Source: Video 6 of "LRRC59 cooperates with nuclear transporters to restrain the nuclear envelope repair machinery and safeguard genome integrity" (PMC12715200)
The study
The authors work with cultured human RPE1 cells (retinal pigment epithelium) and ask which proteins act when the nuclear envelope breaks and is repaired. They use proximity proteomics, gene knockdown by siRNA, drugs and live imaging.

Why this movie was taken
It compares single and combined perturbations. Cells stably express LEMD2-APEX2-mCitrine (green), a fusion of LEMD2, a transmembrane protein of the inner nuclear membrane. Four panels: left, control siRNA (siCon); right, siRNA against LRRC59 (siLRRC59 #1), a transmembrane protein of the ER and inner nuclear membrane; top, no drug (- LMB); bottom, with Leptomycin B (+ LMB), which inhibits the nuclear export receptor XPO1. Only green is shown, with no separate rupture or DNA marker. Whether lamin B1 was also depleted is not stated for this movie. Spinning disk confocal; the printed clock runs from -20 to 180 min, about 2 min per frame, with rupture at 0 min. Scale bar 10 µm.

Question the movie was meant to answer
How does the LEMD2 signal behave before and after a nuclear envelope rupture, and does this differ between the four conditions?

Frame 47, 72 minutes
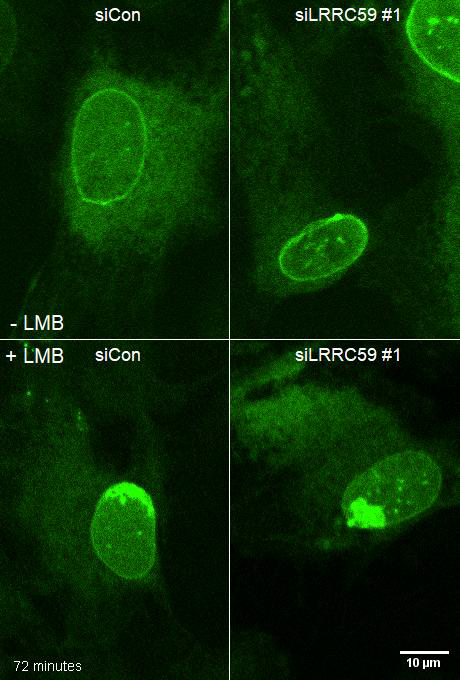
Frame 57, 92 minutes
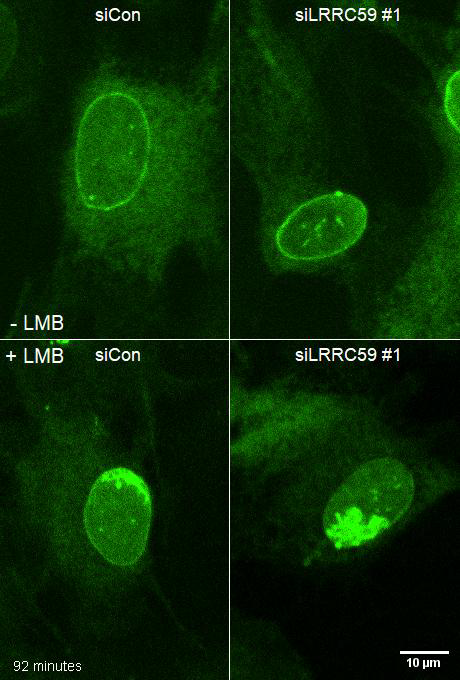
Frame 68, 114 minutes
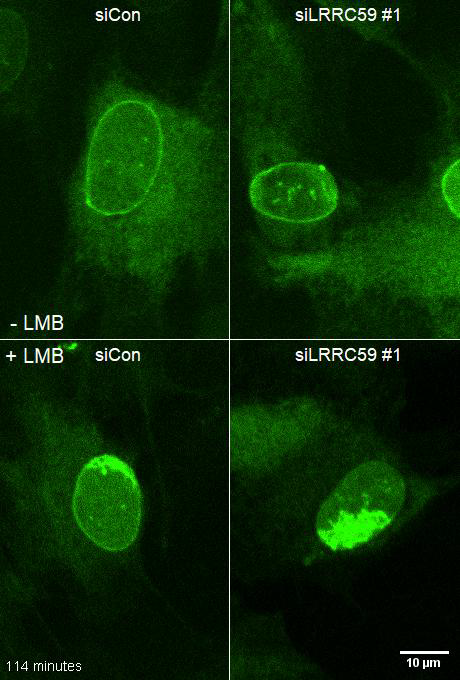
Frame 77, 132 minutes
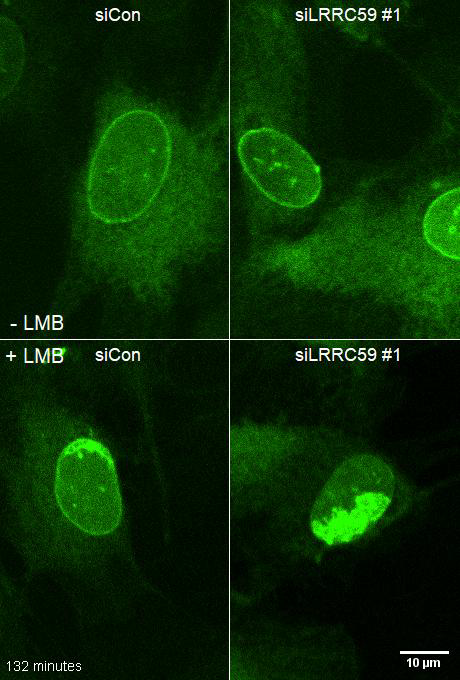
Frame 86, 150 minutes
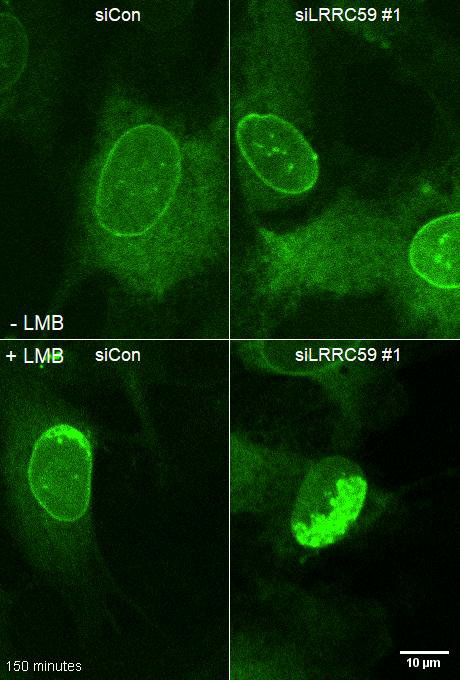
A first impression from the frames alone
The LEMD2 deposit grows in two phases, with a long pause before a larger late expansion. Frames: the deposit stays compact, near 20 µm², until about 60 min. It then reaches about 37 µm² by 72 min and about 111 µm² by 170 min. The drug-treated control instead rises at once and peaks by 44-60 min. Established: Leptomycin B should leave CHMP7 in the nucleus, where it can assemble with LEMD2. Inference: immediate overgrowth should then occur in both nuclei, so the lag suggests a second trigger. This could be repeat opening at the same site, a seed that must reach a critical size, or loss of an LRRC59-dependent step that limits spread. The areas come from a saturated single plane in one cell.

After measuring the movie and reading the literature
Stalled repair-protein patch on a nucleus suddenly regrows
In one filmed nucleus lacking LRRC59 and with nuclear export blocked, the LEMD2 patch at a tear grew slowly for over half an hour, then sped up about nine-fold as the nucleus shrank slightly and its interior brightened; a second tear could explain this but no leakage marker was filmed.

The decisive test is missing: Video 6 has no leakage marker, so whether the nucleus re-opened cannot be shown. What can be shown is the growth pattern, in 1 of 1 doubly treated nuclei and 0 of 1 drug-treated controls.

LEMD2 gathers where the nuclear envelope breaks. In the nucleus lacking LRRC59 and treated with Leptomycin B, the patch reaches about 12 µm² by 24 min, creeps at 0.16 µm²/min to 17 µm² at 62 min, then restarts at 1.42 µm²/min and approaches 100 µm² by 176 min. The restart holds at three thresholds, is visible by eye, and is not a splice. 'Pause' overstates slow growth. The control rises at once, plateaus near 33 µm² and declines.

At the restart, nucleoplasmic LEMD2 steps from 82.6 to 90.1 and the nuclear section shrinks about 5%. The spots inside the nucleus also draw together by about 4%, so the contraction is real in this plane. The first rupture gave the same kind of step; the other three panels show none then. In Video 3, nucleoplasmic LEMD2 rises as the leakage reporter enters in 2 of 2 nuclei. In Video 7, under the same treatment, 1 of 1 nuclei partly recovers its NLS reporter and loses it again at 24 min, after which a stalled CHMP4B cluster expands.

Several measurements go the other way. A weaker brightness-plus-area step at 138-142 min brings no growth burst, and spot contrast falls at the restart, as a focus shift would give. In Video 3 the nucleoplasmic rise outlasts the leak and the nucleus does not shrink. In Video 7 the cluster expands again near 66-72 min without a resolved new leak. Re-opening therefore leads at 0.45, with out-of-plane growth (0.25) and a self-propagating condensate (0.15) not excluded.

The first reader's premise that both drug-treated nuclei should overgrow at once is weak: the paper finds spread in a minority of controls and about half of doubly treated nuclei. LRRC59 loss may explain the extent, not the timing.

The paper reports progressive spread. Fig. 7a skips the restart. Supplementary Fig. 6f already plots at least two late-accelerating nuclei among about eight, and others rise at once; the text does not discuss this. Repetitive rupture is long known. What is left is a modest lead from one nucleus: a restart coinciding with brightening and contraction. Z-stacks of LEMD2 with a leakage reporter in many nuclei would settle it.

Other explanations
(a) Out-of-plane geometry: patch on the upper or lower surface enters the plane as the cell reshapes, perhaps with contraction or focus shift. 0.25. For: single plane, reshaping, spot contrast drop. Against: at least 12 spots remain matched to 74 min with only a few degrees' rotation; growth continues for 100 min. No z-stack, so not excluded.
(b) Seed reaching a critical size, or a self-propagating condensate. 0.15. For: the paper describes a spreading condensate; Video 7's later spread without a resolved leak. Against: does not by itself predict the coincident brightness and contraction steps; siCon+LMB passed 17 µm² by about 14 min and plateaued, though it has LRRC59.
(c) Late loss of an LRRC59-dependent limit. 0.05. May explain the extent of spread, not a start within 2 min.
(d) Segmentation, saturation, splice or display artefact. 0.05.
(e) Something else. 0.05.
The premise that both LMB nuclei should overgrow at once is weak: spread occurs in about 17% of ruptured siCon+LMB nuclei (n=46) and about 51% of siLRRC59+LMB nuclei (n=77), read by eye from Supplementary Fig. 6e.

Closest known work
Nearest: PMC12715200 (source, opened): same spread, same treatment, and delayed or stepped single-nucleus curves in Supplementary Fig. 6f; it does not describe two phases or relate a restart to a leak. PMC4962089 (opened, passages): repetitive ruptures in lamin A/C-deficient nuclei by NLS loss, slower recovery in repeatedly rupturing nuclei, sub-threshold ruptures suggested; no LEMD2 or LMB. PMC6461442 (opened, passages): in yeast, LMB makes Chm7 form nuclear envelope foci and Heh1 activates it; no rupture-timed spread. PMC11445188 (opened, passages): laser-rupture method for early LEMD2 and CHMP7 recruitment. PMC6465242 (abstract only): aberrant ESCRT-III at ruptured micronuclei. Left as new: only the coincidence, in one nucleus, of the restart with brightening and contraction.

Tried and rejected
Radial contour tracking locked onto part of the nucleus; discarded. Patch halo as sole cause of the brightness step: unlikely, as it is seen >9 µm away (77 to 81-86) and the global value stays at 88-91 while the patch grows from 49 to 78 µm². Splice or duplication: none. First Video 7 segmentation failed after 44 min; replaced by guided tracking, still oversized around 60-76 min. Shrinkage as a general rupture sign: fails in Video 3. Brightness-plus-area step as a reliable predictor of growth: fails at 138-142 min. Landmark scale after 76 min: too few spots, not used.

